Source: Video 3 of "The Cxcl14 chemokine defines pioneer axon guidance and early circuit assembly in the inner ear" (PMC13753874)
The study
The authors film neurons and axons of the statoacoustic ganglion (SAG), which lies outside the otic vesicle and connects inner ear hair cells with the brain, in living anaesthetised zebrafish embryos. They study the earliest (pioneer) neurons and their axons, and later-arriving neuroblasts, and test the chemokine Cxcl14.

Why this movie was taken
It is part of the basic description of SAG development; no ablation or knockdown is mentioned for it. It is a single-panel greyscale confocal time-lapse from 30 to 36 h after fertilisation, one frame every 15 min 45 s. The printed clock (h:min:s) runs from 00:00:00 to 06:18:02; many frames in the file are repeats. Scale bar 10 µm. The signal is probably the neurod1:eGFP reporter of sensory neurons and their axons, used in neighbouring movies, but the caption does not say so. Time series were drift-corrected, which may explain shifting black borders. No structures are labelled in the frames.

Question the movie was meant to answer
How, if at all, do labelled cells and axons in this region change in position and shape over these hours?

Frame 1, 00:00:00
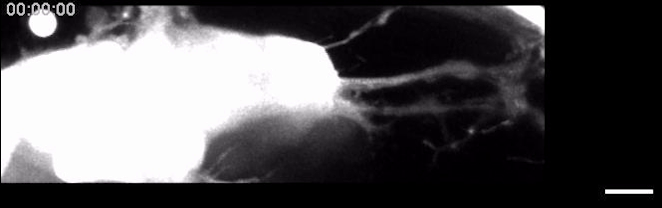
The statoacoustic ganglion is building the wiring that will carry sound and balance signals from inner ear hair cells to the hindbrain. In zebrafish, neuroblasts leave the otic vesicle floor, gather beside it and become bipolar neurons, with one process to the sensory patches and one to the brain. Pioneer neurons come first; ablating them prevents the posterior lobe of the ganglion from forming (PMC10651105). The reporter, probably neurod1:eGFP, would fill cell bodies and axons alike. This movie follows normal development from 30 h, asking whether cells and neurites move, extend or reshape.

At the start a substantial ganglion already exists: labelled somata form a dense mass at least 70 µm long, probably the SAG merged with neighbouring cells such as the anterior lateral line ganglion. Saturation hides individual cells there. Dimmer signal lies below the mass, perhaps weakly expressing neuroblasts, though some is diffuse.

Two roughly parallel tracts leave the tapered end and run about 35 µm to a dim, branched meeting zone. In neighbouring films of this study pioneer axons grow from the same place toward the posterior otic vesicle, so these are probably those axons and this is the posterior side. A bright structure at the far edge is then probably the posterior lateral line (pLL) nerve, and the dim arc above is the hindbrain tract. Thinner neurites, one branched and beaded, lie outside the tracts and may be exploring. A round, isolated body about 6 µm wide could be a separate neuroblast or a dying cell.

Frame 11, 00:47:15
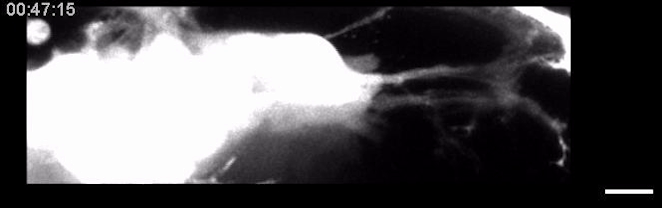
The ganglion's tapered end is advancing along its own axon tracts. The labelled mass reaches about 6 µm further toward the meeting zone, rather more than half of it in the first half hour, shortening the exposed tracts to roughly 27 µm. The base of the thin upper neurite holds nearly still and the meeting zone shifts only about 2 µm toward the ganglion, so drift alone is unlikely to explain this. Somata are probably migrating along the tracts, though cell spreading, or cells brightening or rising into focus, could add to the shift.

A dim, cell-sized bulge, about 7 µm wide, appears on the leading flank by 31 min and grows clearer. It may be a weakly expressing neuroblast joining the ganglion, or a cell entering the focal plane.

Both tracts persist, while the beaded neurites beside them change shape between successive frames, as exploratory branches would. A distal fibre beyond the meeting zone becomes easier to see, but the shifting field partly exposes it, so growth is uncertain. The isolated round body dims and turns mottled, which fits a dying cell but also a focus change.

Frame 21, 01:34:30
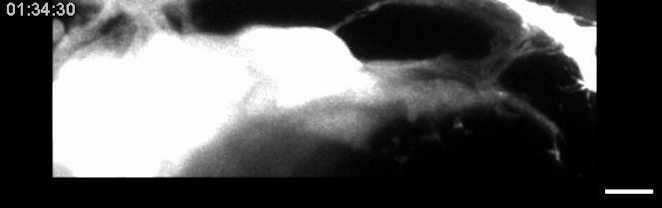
Dim cells appear to be moving out along the axon tracts, so the pathway is changing from bare bundles to a cell-lined bridge. Dim signal on the ganglion's lower flank first pushes outward as a pointed wedge at 01:03, then cell-sized patches lie on the lower tract at 01:18 and the gap between the tracts narrows to a slit. By 01:34 a dim band about 25 µm long fills most of the space up to the meeting zone. The labelled area there doubles, with the largest step between 01:03 and 01:18. In other zebrafish embryos SAG neuroblasts can exceed this pace, with peaks near 60 µm/h (PMC10651105). Weakly expressing neuroblasts are therefore probably using these axons as a track, though added axons, rising reporter or a focus shift could contribute.

The saturated somata do not advance, so the earlier move has paused. The flank bulge flattens into the tract base by 01:03, with a short protrusion beside it, favouring a cell joining, though it could have left focus.

The distal fibre keeps its length and branched tip, while the exploratory neurites shrink to a few puncta, suggesting retraction or loss of focus. The round body leaves the field, its fate unresolved.

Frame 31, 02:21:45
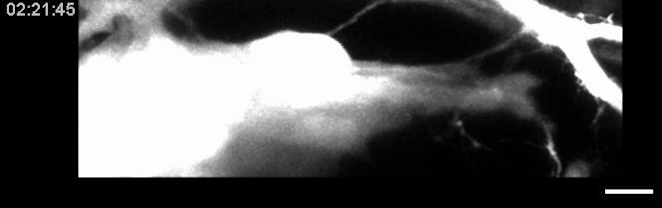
The dim, cell-lined band is pushing past the old meeting zone, as expected if weakly expressing neuroblasts keep following axons already laid. It stays put until 01:50, then gains about 7 µm by 02:21, ending in a broad, ragged front that covers the first part of the distal fibre. A spreading growth front of axons could look similar. The saturated mass barely advances with it.

The distal fibre is growing and exploring: it becomes brighter, bears a fine side branch and reaches the edge of the field by 02:06. A film of the same embryo with a little more room below shows its tip advancing about 7 µm from 01:34 to 02:06. The neighbouring exploratory neurites form a small star at 02:06 and a beaded, branched process by 02:21, so their earlier loss was not lasting.

The loose web linking the upper tract to the bright outer structure, probably pLL nerve, opens into a few separate strands, the clearest one straight. These are probably SAG–pLL axon contacts, which may be bundling or coming under tension. By 02:21 the nerve also sends a thin protrusion several micrometres long toward the space where the tip of another labelled body has just entered the field.

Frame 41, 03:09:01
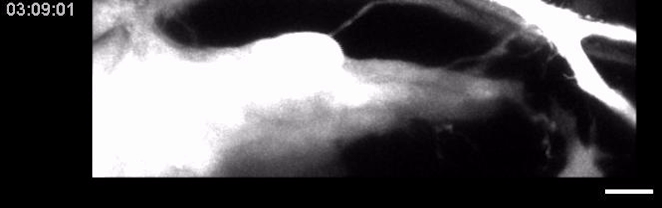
The pathway is now filling and brightening rather than lengthening. The dim band fills in against the saturated mass and blurs the separate tracts from 02:37, as expected if more cells or axons pack onto the existing route, or if cells there raise their reporter. A rounded patch about 5 µm across, clearest at 02:53, could be a soma within it. The band's front tapers and recedes about 3 µm, and the saturated tip stays in place, so the earlier advance has stalled.

The distal fibre has switched from growth to retraction. A bright bead forms on it at 02:37 with only a faint thread beyond, and by 02:53 the thread and side branch are gone, leaving the tip about 6 µm short of its former reach; it ends kinked and beaded. The neighbouring neurites again shrink to puncta.

The labelled body beyond the fibre advances into the field at roughly 10 µm/h until 02:53 and changes from elongated to star-shaped, with processes toward the fibre and the outer nerve. It may be a migrating cell or group, or a front of axons from another ganglion. The nerve in turn extends a protrusion toward it at 02:53, so contact may be sought from both sides. The strands between the SAG tract and this nerve number two or three, so they remain separate.

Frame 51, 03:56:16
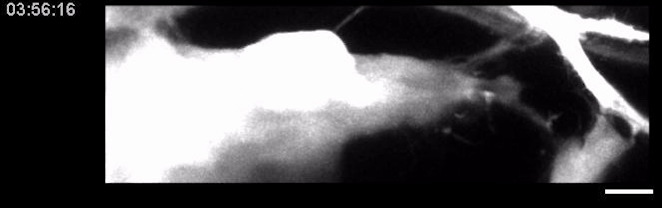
The region beyond the ganglion is now changing most: the labelled body there is linking to the bright outer structure, probably the pLL nerve. A pointed process leads toward the nerve at 03:24, reaches it by 03:40 and is broad with more than one contact by 03:56, as more of the body enters view. It is probably a cell group or an axon front from another ganglion, migrating or spreading onto the nerve, although overlap in depth could mimic contact.

The main pathway does not lengthen. Its front stays put, but a lobe about 5 µm across stands out there from 03:40, possibly a leading cell or large growth cone. Behind it the band keeps brightening. The distal fibre changes from kinked and beaded to smooth, ending in a small branched tip, so remodelling fits better than steady retraction. A bright focus at the meeting zone becomes star-shaped, and the nearby exploratory neurites re-extend from puncta by 03:56.

The strands joining the SAG tract to the nerve draw together into one main band with a fine companion, as if some of these contacts are bundling or being lost.

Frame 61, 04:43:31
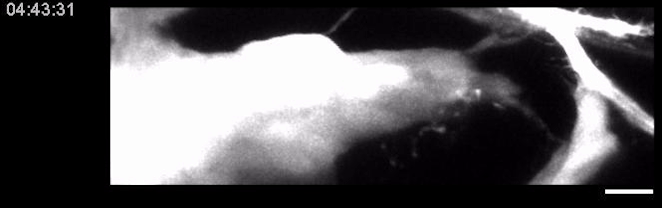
The labelled body beyond the ganglion is settling onto one main attachment. Its side contact is gone by 04:12, leaving a stalk about 2 µm wide on the bright outer structure; a side spike re-extends by 04:27 without clearly touching, then shortens to a blunt bump. The stalk meanwhile widens to about 6 µm by 04:43, as if cytoplasm, axons or a soma is moving into the favoured process, as in a migrating cell or group. Refocusing could add to the thickening.

The distal fibre's tip also changes: its branches give way to a bright swelling at 04:12, and by 04:43 a thin shaft reaches the body's dimmer flank. A meeting between the two is therefore possible through the fibre's growth, although they may only overlap in depth.

The saturated wedge gains about 3 µm by 04:12 and 4–5 µm by 04:43, while the dim band broadens near the meeting zone, probably as more cells or axons fill the route. Since the band is also brightening, some of the wedge's gain may be cells crossing into saturation rather than moving. The leading lobe makes no headway. Nearby neurites re-extend from puncta again.

Only one strand, a few micrometres thick, now clearly joins the SAG side to the pLL nerve, where several stood earlier, so these contacts are becoming fewer.

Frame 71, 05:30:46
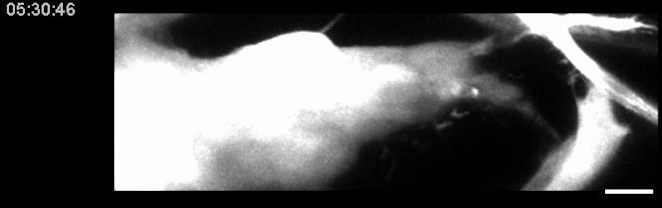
The labelled body beyond the ganglion is still changing its hold on the axon bundle, so my account of it settling onto one attachment was premature. Its stalk narrows to about 4.5 µm at 04:59, then broadens to roughly 6–7 µm by 05:15. A side strand appears beside the stalk at 05:15, and by 05:30 the two enclose a small gap. The blunt side bump flattens, then sharpens into a spike. Repeated actin-driven protrusion, as in a migrating cell, would probably explain this, though strands moving through focus could mimic some of it.

The distal fibre still reaches or nearly reaches the body's dim flank throughout. This makes a chance alignment less likely, but does not show a true contact.

The ganglion's saturated tip and leading lobe make no clear headway, while its lower flank brightens and bulges 2–3 µm, perhaps as cells or axons accumulate. The exploratory neurites shrink to short fragments beside the pathway, another phase of their turnover.

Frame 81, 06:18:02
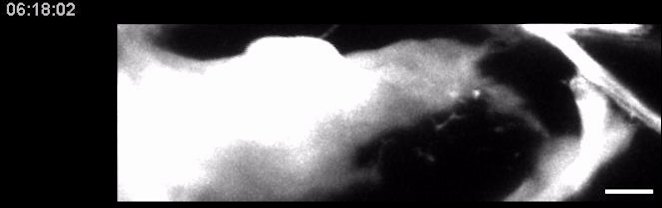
The labelled body beyond the ganglion stays attached to the axon bundle while reorganising. The gap beside its stalk fills with dim signal by 05:46 and becomes a broad, bright contact by 06:02. By 06:18 a fine dark cleft separates the two and short spikes edge the body's tip. Contact without fusion seems likely, perhaps with growth cones or a cell edge probing the bundle, although overlap in depth remains possible. The bright core now stands apart from dimmer flanks, suggesting several cells or axons. The distal fibre thickens and still meets one flank, which itself spreads toward the fibre.

The dim band's upper edge moves outward about 1 µm and brightens, while the saturated spur behind it draws back roughly 4 µm into a blunt front. A dim projection also appears on the lower flank. Cells are probably packing and rearranging rather than advancing. The exploratory neurites re-form a branched process.

Only a short, dim bridge now joins the band to the pLL nerve. The SAG–pLL strands have thus been largely lost, although the band's outward swelling has also covered part of their length.

Over six hours, early filling of existing axon tracts thus gave way to thickening and local remodelling.

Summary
The statoacoustic ganglion relays hair-cell signals to the hindbrain. In zebrafish, its neuroblasts leave the otic vesicle and join pioneer neurons and axons. Here a dense, labelled cell mass, probably this ganglion, already has two axon tracts at 00:00, probably pioneer axons running toward the posterior otic vesicle. By 00:47 its saturated tip has advanced about 6 µm along them. Dimmer, probably weakly expressing cells then seem to spread from its lower flank and line the route: a band about 25 µm long fills the space between the tracts by 01:34 and gains about 7 µm by 02:21. From 02:37 lengthening stalls, while the band broadens and brightens through 06:18, probably as cells or axons pack onto the existing path. The distal fibre grows until 02:06, retracts about 6 µm by 02:53, then regrows, while neighbouring neurites alternate between puncta and branches. Several strands that join the SAG tracts to the bright outer structure, probably the pLL nerve, dwindle to one by 04:43 and a short remnant by 06:18. A labelled body visible at the edge by 02:21 reaches that nerve at 03:40 and keeps reshaping its contacts. The ganglion thus appears to build a posterior extension along early axons while its links with a neighbouring nerve are lost.

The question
The movie answers this partly. Labelled structures clearly change: separate tracts at 00:00 become a partly filled band by 01:34, which is broad and continuous by 04:43 and 06:18. Labelled area on the route rises about 3.5-fold, and the band's mean brightness about doubles. The distal fibre, exploratory neurites, SAG–pLL strands and outlying body also change shape. Net displacement is less certain. The tip's early advance exceeds the movement of nearby landmarks, but later gains are small or reversed. Saturation hides single somata, and changing focus, brightness and field could mimic filling or contact. Cell migration, cell identity and axon guidance of cells are therefore inferred, not shown. Exact age is also uncertain, because another film that overlaps this one in the same embryo is captioned with stages about four to five hours younger.

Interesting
1. SAG–pLL strands disappear as the band grows. The overlapping film's caption describes disassembly of SAG–pLL axon contacts, so the loss itself is fairly secure; its cause is not. Active retraction, bundling, or replacement by arriving cells could each explain it. Labelling the two nerves separately and imaging full z-stacks while delaying neuroblast arrival would test this.

2. The outlying body attaches to the pLL nerve after protrusions extend from both sides, and meets the distal fibre. It could be another ganglion's cells or axons, perhaps glossopharyngeal, joining a shared route into the hindbrain. The apparent attachment is fairly secure; true contact and identity are not. Ganglion-specific membrane and nuclear labels would test this.

3. Dim signal fills the route while the saturated mass barely follows. Pioneer ablation is known to abolish the posterior lobe (PMC10651105), so newly arriving cells may use older axons as a scaffold. However, tracked neuroblasts in that work gathered anteriorly, and added axons, rising reporter or out-of-focus light are possible, so confidence is low to moderate. Photoconverting single cells and tracking nuclei, with and without cutting the axons alone, would test it.

